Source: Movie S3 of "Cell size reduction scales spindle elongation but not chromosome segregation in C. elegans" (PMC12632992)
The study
The authors film early Caenorhabditis elegans embryos by lattice light-sheet microscopy and measure cell size, mitotic spindles and chromosome movement in each cell from the 2- to the 64-cell stage, in wild type and in embryos whose size is altered by RNAi.

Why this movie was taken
It is the example of an embryo from a mother fed ani-2 RNAi, used to obtain embryos smaller than wild type. Green is GFP::γ-tubulin (centrosomes). Magenta is both mCherry::histone H2B (chromosomes) and mKate2::PH (plasma membrane), shown in one channel. Upper panel: two-dimensional view, included to make the weak chromosome signal visible. Lower panel: maximum Z-projection of the same embryo. Imaged uncompressed at 20°C, from the 2-cell stage onward. Stated time resolution 10.3 s; the printed clock runs from 00:00:00 to 02:51:29 over 252 frames, so the file appears to be subsampled to about 41 s per frame. Scale bar 10 µm.

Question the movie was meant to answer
How do cells, centrosomes and chromosomes look and behave during successive early divisions in an ani-2(RNAi) embryo?

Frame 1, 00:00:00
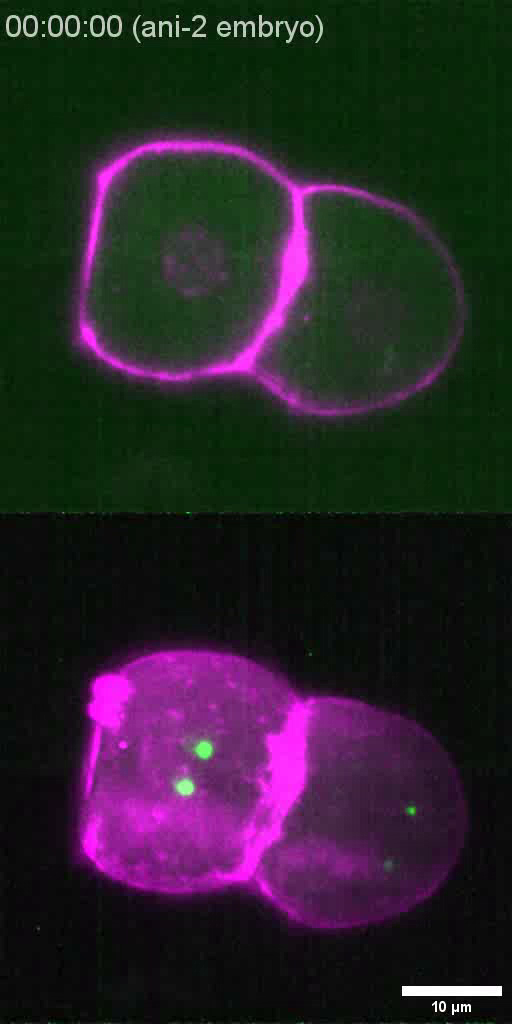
This is a two-cell *C. elegans* embryo: the larger anterior cell, AB, is pressed against the smaller germline-lineage cell, P1. The polar bodies are probably the bright pair of bodies at AB's outer end. The mother's ANI-2, an anillin-family protein, normally stabilises the bridges linking germ cells to their shared cytoplasm. Its loss yields oocytes of abnormal size, and this embryo is only about 40 µm long, against 49 µm in the companion wild-type movie. Early cleavages divide the egg without growth, so cells shrink each round, and the experiment asks how centrosomes, spindles and chromosome movement behave in cells that start small.

AB is preparing for mitosis ahead of P1, the usual order at this stage. Its two centrosomes have already accumulated much γ-tubulin, which nucleates spindle microtubules, and they overlie the nucleus in projection, so their axis is probably tilted in depth. AB's histone is still confined to a round nucleus about 6 µm wide, with faint patches that suggest early chromosome condensation. P1's nucleus is fainter, and its centrosomes are smaller and dimmer, consistent with less maturation, although depth may dim one of them. Neither cell has a spindle or furrow yet. The membrane is thickest at the AB–P1 contact, where two membranes meet and probably fold.

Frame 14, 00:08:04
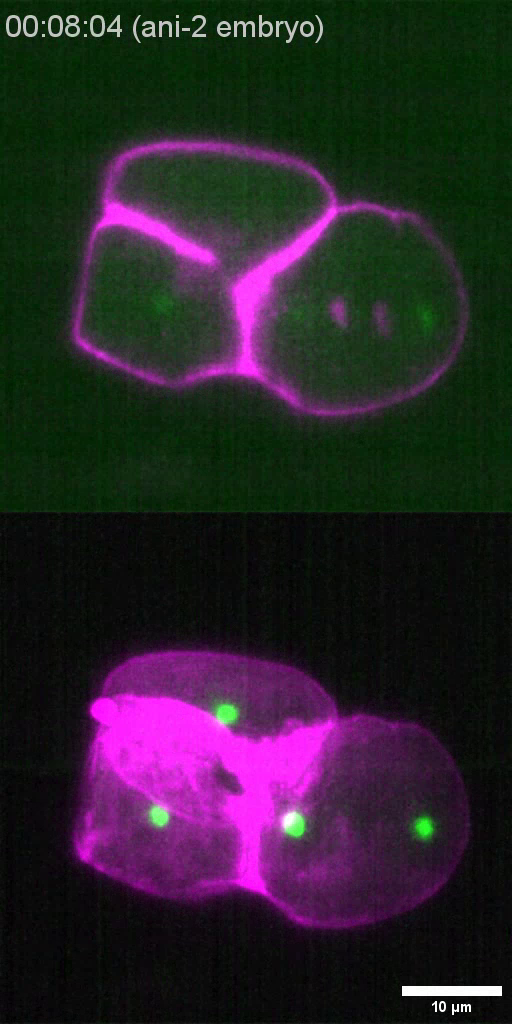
AB has gone through mitosis and nearly finished cleaving, while P1 has only reached anaphase. AB's chromatin condensed into separate bodies, then gathered compactly by 04:38. Its centrosomes, about 4 µm apart in projection at the start, were nearly 10 µm apart by then and 15 µm apart by 06:00, so anaphase elongation was probably under way by 05:19, and a furrow cut between them. By 08:04 the contractile ring, presumably driven by actomyosin, has narrowed to a gap about 3 µm wide beside P1. Closure is therefore off-centre, advancing mainly from the outer surface. One polar body probably travelled inward with the furrow. AB's centrosomes are now smaller and about 12.5 µm apart, consistent with γ-tubulin loss and spindle disassembly at mitotic exit.

P1's centrosome pair turned from across the embryo to along its long axis by 01:53, probably through dynein pulling on astral microtubules at the cortex. Their γ-tubulin then rose strongly, supporting the earlier reading of immaturity. P1 formed a metaphase plate by 06:41; its two chromosome sets are now about 4.4 µm apart, and its poles have separated from roughly 10 to 13 µm.

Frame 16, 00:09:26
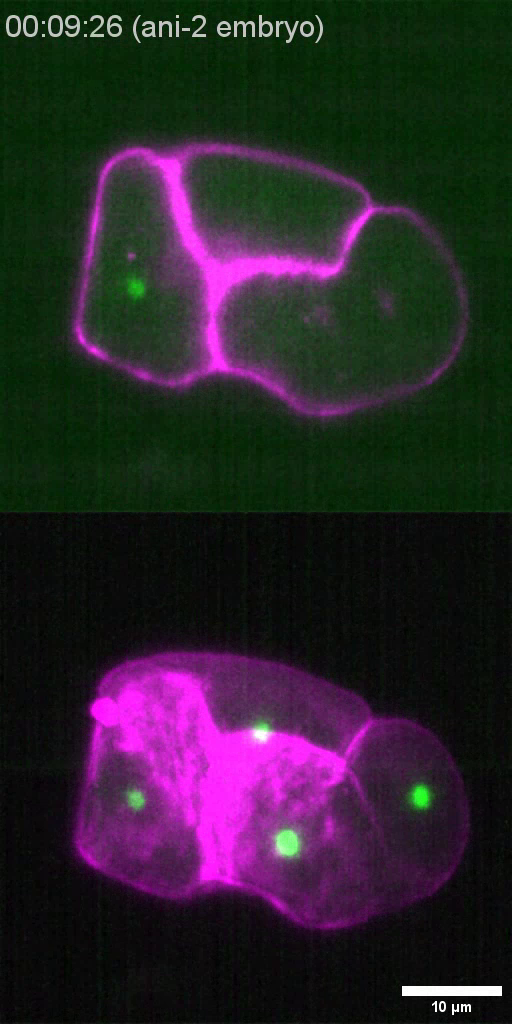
AB's cytokinetic ring has closed: by 08:45 a continuous membrane separates the daughters and the remaining gap beside P1 is gone. Whether a thin midbody bridge persists cannot be resolved. The daughters then slide past each other, swinging their shared contact from roughly 25° to 65° relative to the embryo's long axis. One extends over P1, carrying its centrosome about 3–4 µm posteriorly, and is therefore probably ABp; the other becomes the anterior cell, ABa. In wild type, eggshell confinement, spindle elongation and cortical forces drive this skewing, and probably do here. ABa's γ-tubulin dims, consistent with continued centrosome disassembly.

P1 is in late anaphase or telophase. Its chromosome sets moved from about 4.5 to 6–7 µm apart, mostly by 08:45, and its poles reach about 14 µm. The fading histone may reflect decondensation or movement out of plane. The spindle tilts about 20° as its posterior pole moves toward ABp's side, and a one-sided furrow appears beneath ABp. ABp's pressure may contribute to that indentation.

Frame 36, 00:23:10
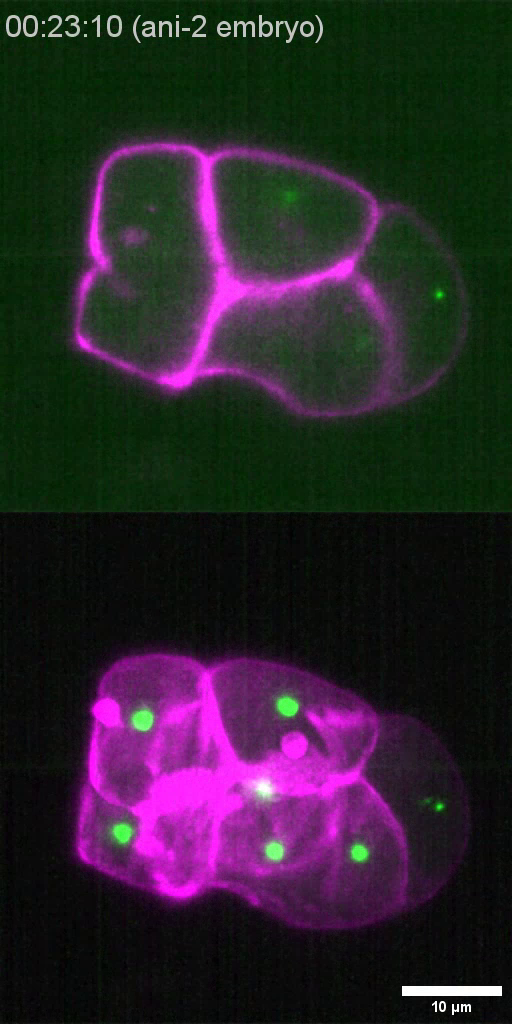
The embryo completes its second cleavage round and begins the next. P1's division has finished by 11:30, giving EMS and P2. The AB daughters pass quickly through interphase: γ-tubulin falls to small paired foci that separate by 14:14, then rises strongly from 16:18 to 18:22, consistent with centrosome maturation. ABa's enlarged nucleus turns granular as chromatin condenses. By 21:06 its chromosomes form a plate about 5 µm long, with the spindle across the embryo's long axis. By 23:10 ABa's chromosomes have parted, its poles have moved from about 8 to 11.5 µm apart, and a furrow enters from its anterior surface, about 16 minutes after AB's furrow appeared.

ABp's poles separate from about 5 to 8.5 µm, suggesting similar progress. The compact bright body beside its pole is probably the internalised polar body.

EMS follows, its centrosomes enlarging and separating along the long axis. P2 lags, with tiny foci about 1 µm apart; in wild type, differences in PLK-1 and checkpoint activity delay this lineage. The ABa–ABp contact swings upright, probably through mitotic rounding.

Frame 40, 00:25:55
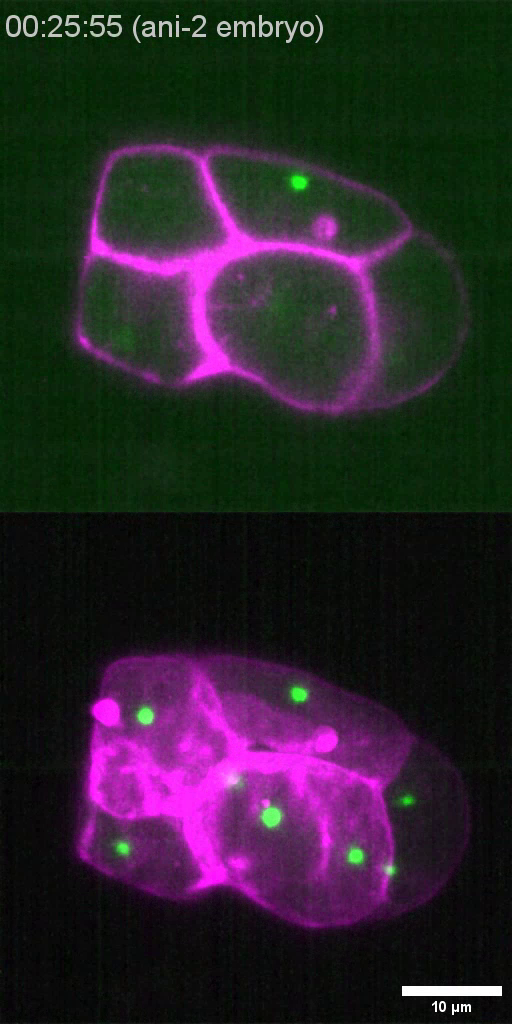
ABa and ABp complete cleavage almost together. ABa's furrow cuts inward from the exposed anterior surface toward EMS. The one-sided front leaves about 3.5 µm open at 25:14; by 25:55 a continuous membrane separates the daughters. Contact with ABp and EMS may restrain the inner cortex, or the contractile ring may simply close off-centre. ABa's faint chromatin masses flank the advancing furrow, its poles spread from about 11 to 13 µm, and γ-tubulin foci shrink as it exits mitosis.

ABp divides in depth, so the section misses its furrow, but in projection a membrane with a round opening crosses between its poles, as it did when AB cleaved. The opening, probably the contractile ring, is about 5 µm wide at 24:33, a slit by 25:14 and nearly shut by 25:55, closing beside the EMS contact. ABp's poles reach about 11 µm as the cell stretches posteriorly. The rimmed body it carries supports an internalised polar body.

EMS rounds up, probably by mitotic cortical stiffening, and its spindle axis tilts about 25°; its chromosome stage is unclear.

P2's centrosomes separate steadily from 1 to 7 µm and brighten. They end near the EMS-facing side, roughly transverse to the embryo, probably carried around the nucleus by dynein as P2 approaches mitosis.

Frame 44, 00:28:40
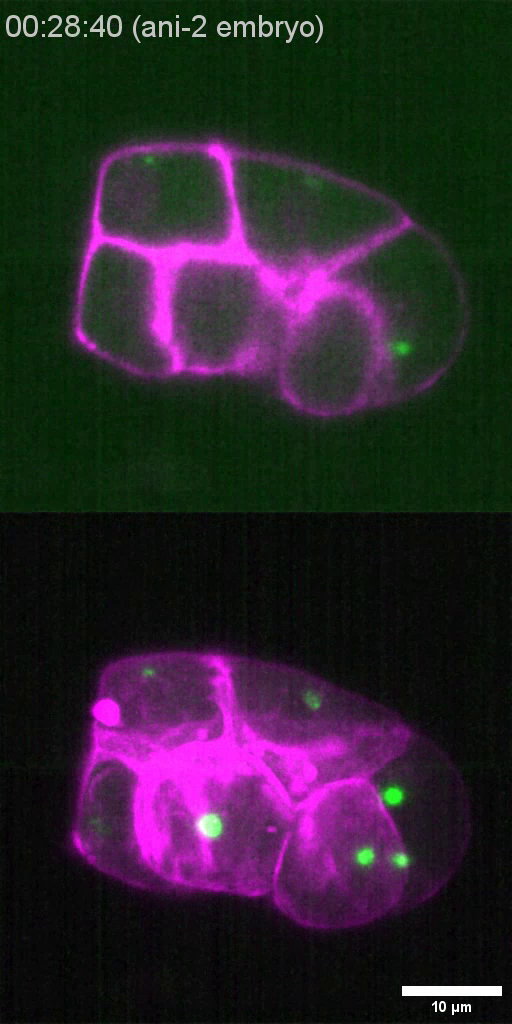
EMS passes through anaphase-like pole separation and cleaves into an anterior cell, MS, and a posterior cell, E, beside P2. Its poles move from about 9 to 15.5 µm apart in projection, mostly by 27:17, probably through spindle elongation and cortical pulling; their axis returns from about 25° to 11° off the embryo's long axis, undoing the earlier tilt. In wild type, Wnt and Src signals from P2 help align this spindle. EMS lengthens, furrows from both sides by 27:58, and E appears fully outlined at 28:40, although oblique membrane obscures final closure. ABp's membrane and the polar body follow the cleft inward, while MS compresses the neighbouring ABa daughter by about 3–4 µm.

The opening between ABp's poles is no longer visible by 27:17, so its contractile ring has probably closed. An upper ABa daughter and ABp's territory regain diffuse, rounded histone areas as γ-tubulin dwindles, consistent with nuclear re-formation and mitotic exit in both AB daughters.

P2's centrosomes brighten while staying about 6–7 µm apart, so they are maturing as P2 still lags.

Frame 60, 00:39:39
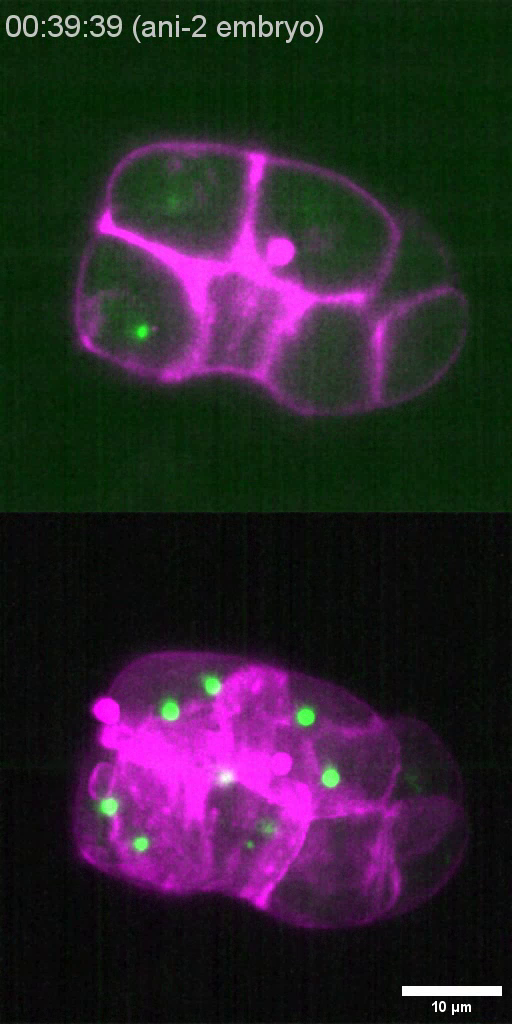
P2 divides, completing the probable eight-cell stage, while the AB granddaughters start another mitosis. P2 rounds up, its poles spread from about 7 to 11 µm by 34:09, and a membrane then separates its daughters. The one touching E is probably the germline cell P3 and the other C, as in wild type. Their γ-tubulin fades by 39:39, and the old EMS poles in MS and E have dimmed by 34:09, consistent with mitotic exit.

Tiny AB-lineage foci enlarge sharply after 34:09. Four pairs, two in ABa daughters, one in the visible ABp daughter and a deeper, blurred one probably in the other ABp daughter, now lie about 5–7 µm apart. Patchy histone suggests condensation, and the near-synchrony fits their shared lineage. MS trails, with tiny foci only about 2–3 µm apart.

The lower ABa daughter rounds and regains the space MS had compressed. The polar body is now a smooth sphere that seems to indent or lie within the ABp daughter, probably engulfed.

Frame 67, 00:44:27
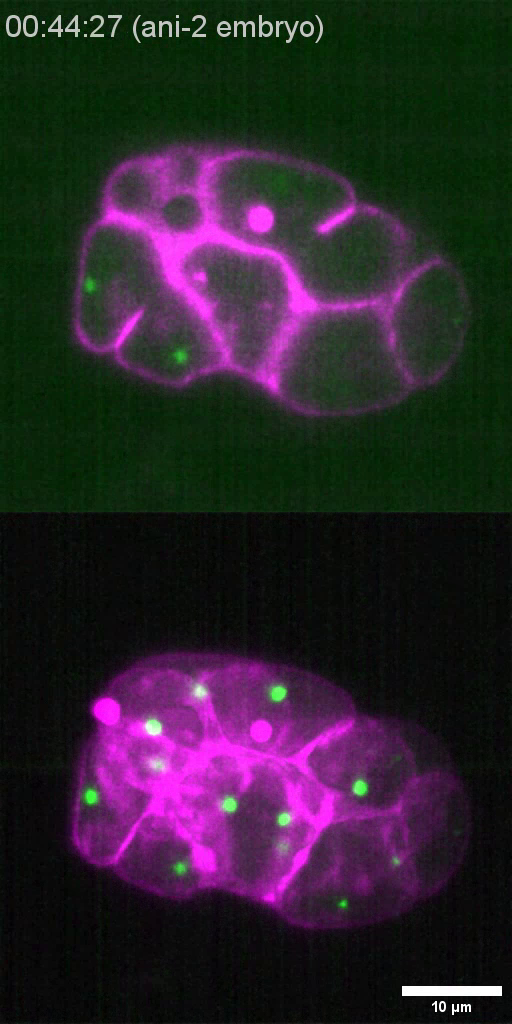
The AB granddaughters pass from metaphase into anaphase and start cleaving almost together, so their shared cell-cycle timing persists in this small embryo. Histone forms compact plates in both ABa daughters and the visible ABp daughter by 41:01. Poles then spread from 7–8 to about 12 µm in the lower ABa and ABp daughters, mostly by 43:05, probably through spindle elongation and cortical pulling. Furrows indent their outer surfaces by 43:05 and reach 4 µm deep by 44:27, again one-sided. The upper ABa daughter's poles stay 6–7 µm apart in projection, and a round membrane opening there narrows, perhaps its contractile ring seen face-on. The engulfed polar body lies on the anterior side of ABp's furrow.

The deeper pair, parting from about 7 to 15 µm, probably marks anaphase in the fourth AB cell. MS's own foci brighten and separate to nearly 6 µm as it nears mitosis. Smaller foci in or beside E suggest that E trails MS.

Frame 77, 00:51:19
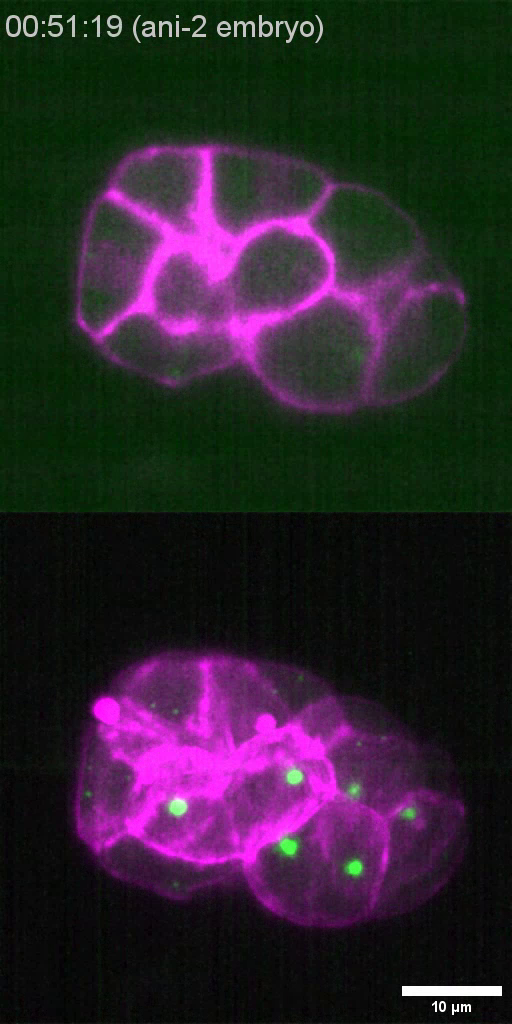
The AB granddaughters complete cleavage and exit mitosis, while the EMS daughters take over in order: MS divides and E follows. Membranes close across the lower ABa and ABp daughters by 46:31, and γ-tubulin fades to tiny, locally paired foci as diffuse histone areas return, consistent with centrosome disassembly and nuclear re-formation. The upper ABa daughter's round opening, nearly 4 µm wide at 44:27, shrinks to a pinhole by 47:12, in step with its sisters' furrows, supporting ring closure.

MS's centrosomes brighten while holding about 6–7 µm apart, then separate quickly to 12 µm after 49:16, consistent with anaphase spindle elongation. By 51:19 its cortex pinches deepest from the AB-facing side, so this one-sided furrow starts at a cell contact rather than the exposed surface. As MS lengthens, it squeezes the lower ABa daughter.

E's centrosomes brighten but stay about 7 µm apart as the cell rounds, suggesting metaphase and confirming its lag behind MS. Another pair, about 6 µm apart beside P3, probably marks C approaching mitosis; P3 shows no comparable maturation.

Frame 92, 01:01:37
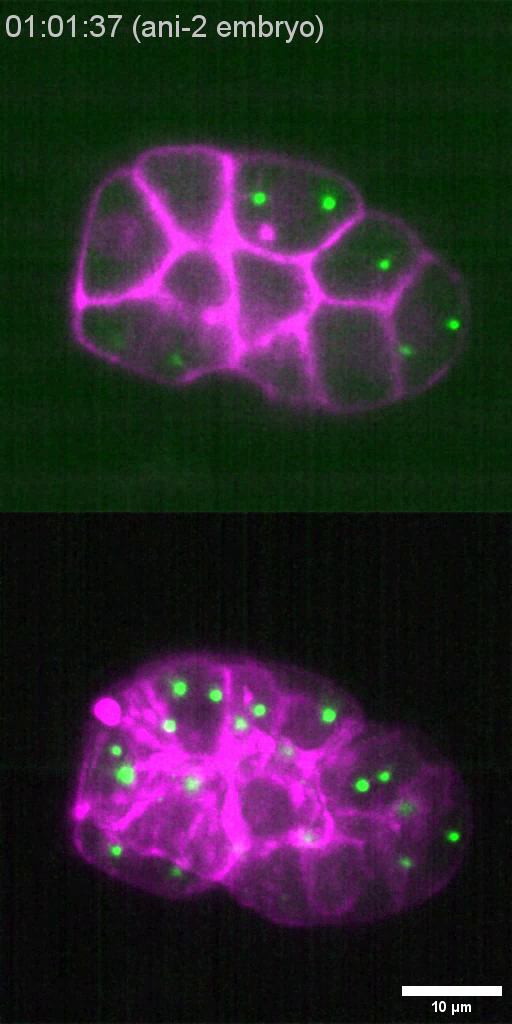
The EMS descendants and C finish mitosis in turn, while the AB lineage begins its next round and P3 follows. A continuous membrane separates MSa and MSp by 54:45. E lags by roughly two minutes: its poles spread from 7 to about 12 µm between 51:19 and 53:23, consistent with anaphase elongation, and a membrane divides it into Ea and Ep by 56:49. C's poles then part from about 6 to 11 µm, mostly after 54:45, and later become diffuse; a shrinking round membrane profile may be its contractile ring or simply its receding cap.

In the AB cells, tiny γ-tubulin foci separate from about 58:11 and enlarge sharply by 01:01:37, showing renewed, near-synchronous centrosome maturation. In the polar-body-bearing ABp descendant, the pair moves from about 5 to 7 µm apart and swings nearly 80° to lie lengthwise, probably through dynein pulling.

P3's pair is now about 5 µm apart and brighter, so the germline cell is at last preparing for mitosis.

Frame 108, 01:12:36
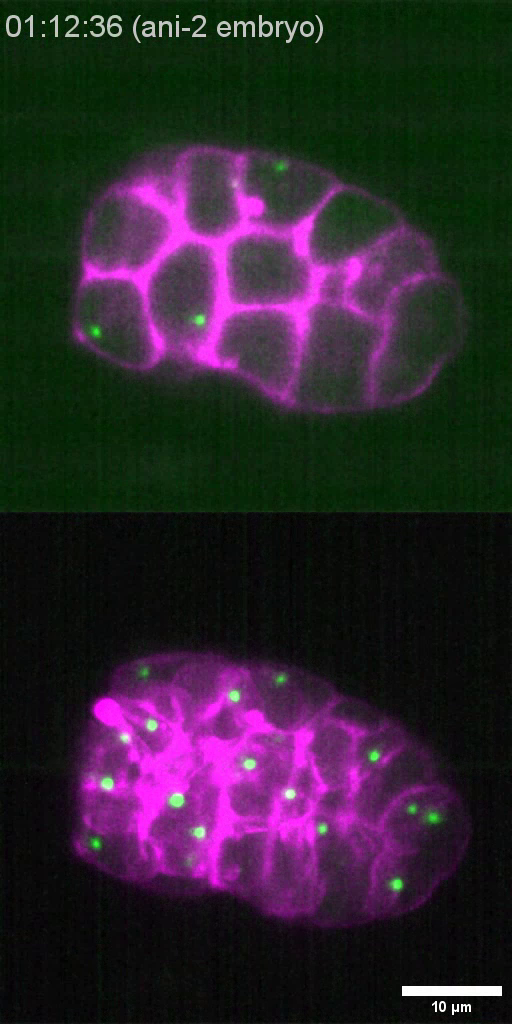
The AB descendants divide almost together again. In the polar-body-bearing ABp descendant, chromosomes form a plate by 01:05:03, with poles about 6 µm apart. By 01:07:07 the chromosome sets are 5–6 µm apart and the poles about 10 µm, and the poles reach about 11 µm by 01:08:29. Both the plate-stage and final spacings are slightly smaller than the 8 and 12.5 µm of the previous round, consistent with spindles shrinking along with cells, although tilt also shortens projected distances. A one-sided furrow grows inward from the exposed surface from about 01:07:48, and membrane spans the cell by 01:12:36; the anterior daughter keeps the polar body.

An anterior ABa descendant shows a compact chromatin disc, probably a metaphase plate seen face-on. New membranes subdivide the anterior region by 01:09:10, and most AB foci then dim as the cells exit mitosis.

Two central pairs, about 4–5 µm apart, brighten sharply after 01:10:33. They probably mark MS daughters entering mitosis after AB again. P3's poles, if correctly paired, spread from about 5 to 7.5 µm after 01:10:33 as the cell lengthens, suggesting anaphase onset; no furrow is clear.

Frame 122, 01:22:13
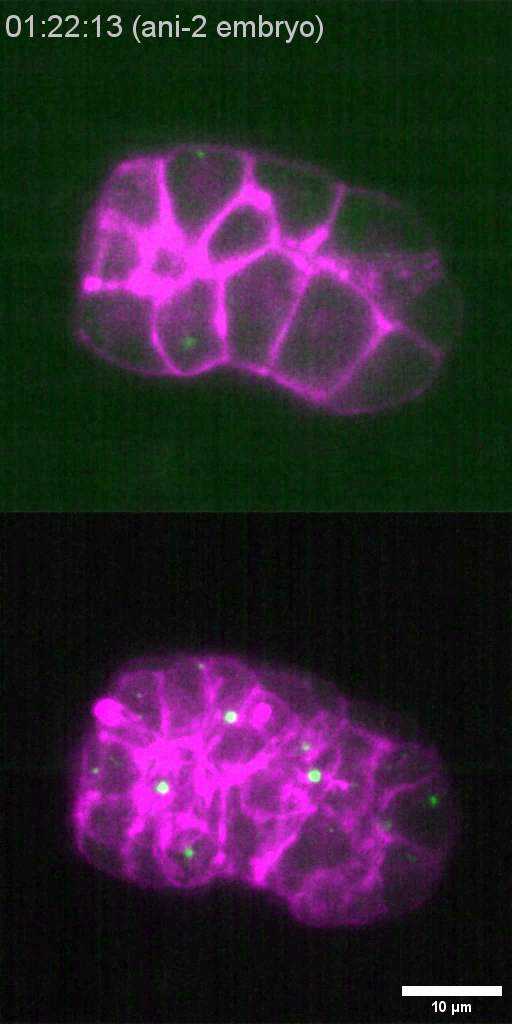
The probable MS daughters divide while most AB cells rest in interphase, extending the order of AB before MS. Their cortices round up by 01:16:02. In the posterior daughter, the poles spread from about 6 to 6.5 µm by 01:17:25, then jump to 9.5 µm by 01:18:47, consistent with rapid anaphase elongation. The anterior daughter divides at the same time: its poles spread from about 5.5 to 8 µm in projection by 01:18:06, and its chromatin lies close to one pole at 01:17:25; the rounded profile then shrinks abruptly and soon holds diffuse histone, consistent with cleavage and nuclear re-formation.

P3 has probably divided too: a membrane crosses between its former poles by 01:16:02 and their γ-tubulin fades, supporting the earlier anaphase reading. In wild type this yields P4 and D.

AB descendants retain only tiny centrosomes and regain rounded nuclei. Two larger cells behind the MS territory, perhaps Ea and Ep, show diffuse nuclei without clear centrosome maturation. In wild type, these cells gain a gap phase before ingressing, but no ingression is clear here.

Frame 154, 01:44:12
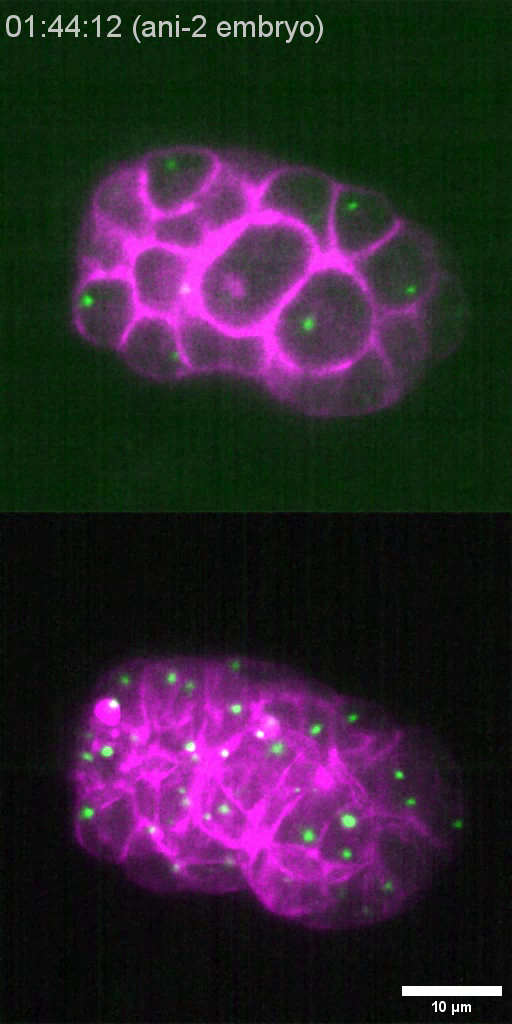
Gastrulation has begun: the two large cells earlier assigned as Ea and Ep move inside, which supports that identification. At 01:22:13 both still reach the embryo surface. By 01:33:12 their outer ends have narrowed and neighbours meet beneath them, while Ea broadens inward as the small profile above it flattens. A posterior cell, perhaps P4 or D, slides under Ep, and by 01:44:12 other cells enclose both in section. In wild type, actomyosin-driven apical constriction pulls these endoderm precursors inward, and probably does here.

Meanwhile the AB lineage completes another near-synchronous mitosis. Tiny γ-tubulin foci enlarge sharply between 01:29:46 and 01:36:38, then many dim as new membranes subdivide the outer cells. Two posterior pairs peak earlier, between about 01:25:39 and 01:29:05, and one then widens from about 5.5 to 10 µm; they probably mark C daughters dividing.

Only after internalising do the E daughters enter mitosis, consistent with their lengthened cell cycle. Ea rounds up and forms a chromosome plate by 01:42:49; by 01:44:12 its visible chromatin has moved toward one pole and the cell is lengthening, so anaphase has probably begun. Ep rounds up with a brightening centrosome and follows.

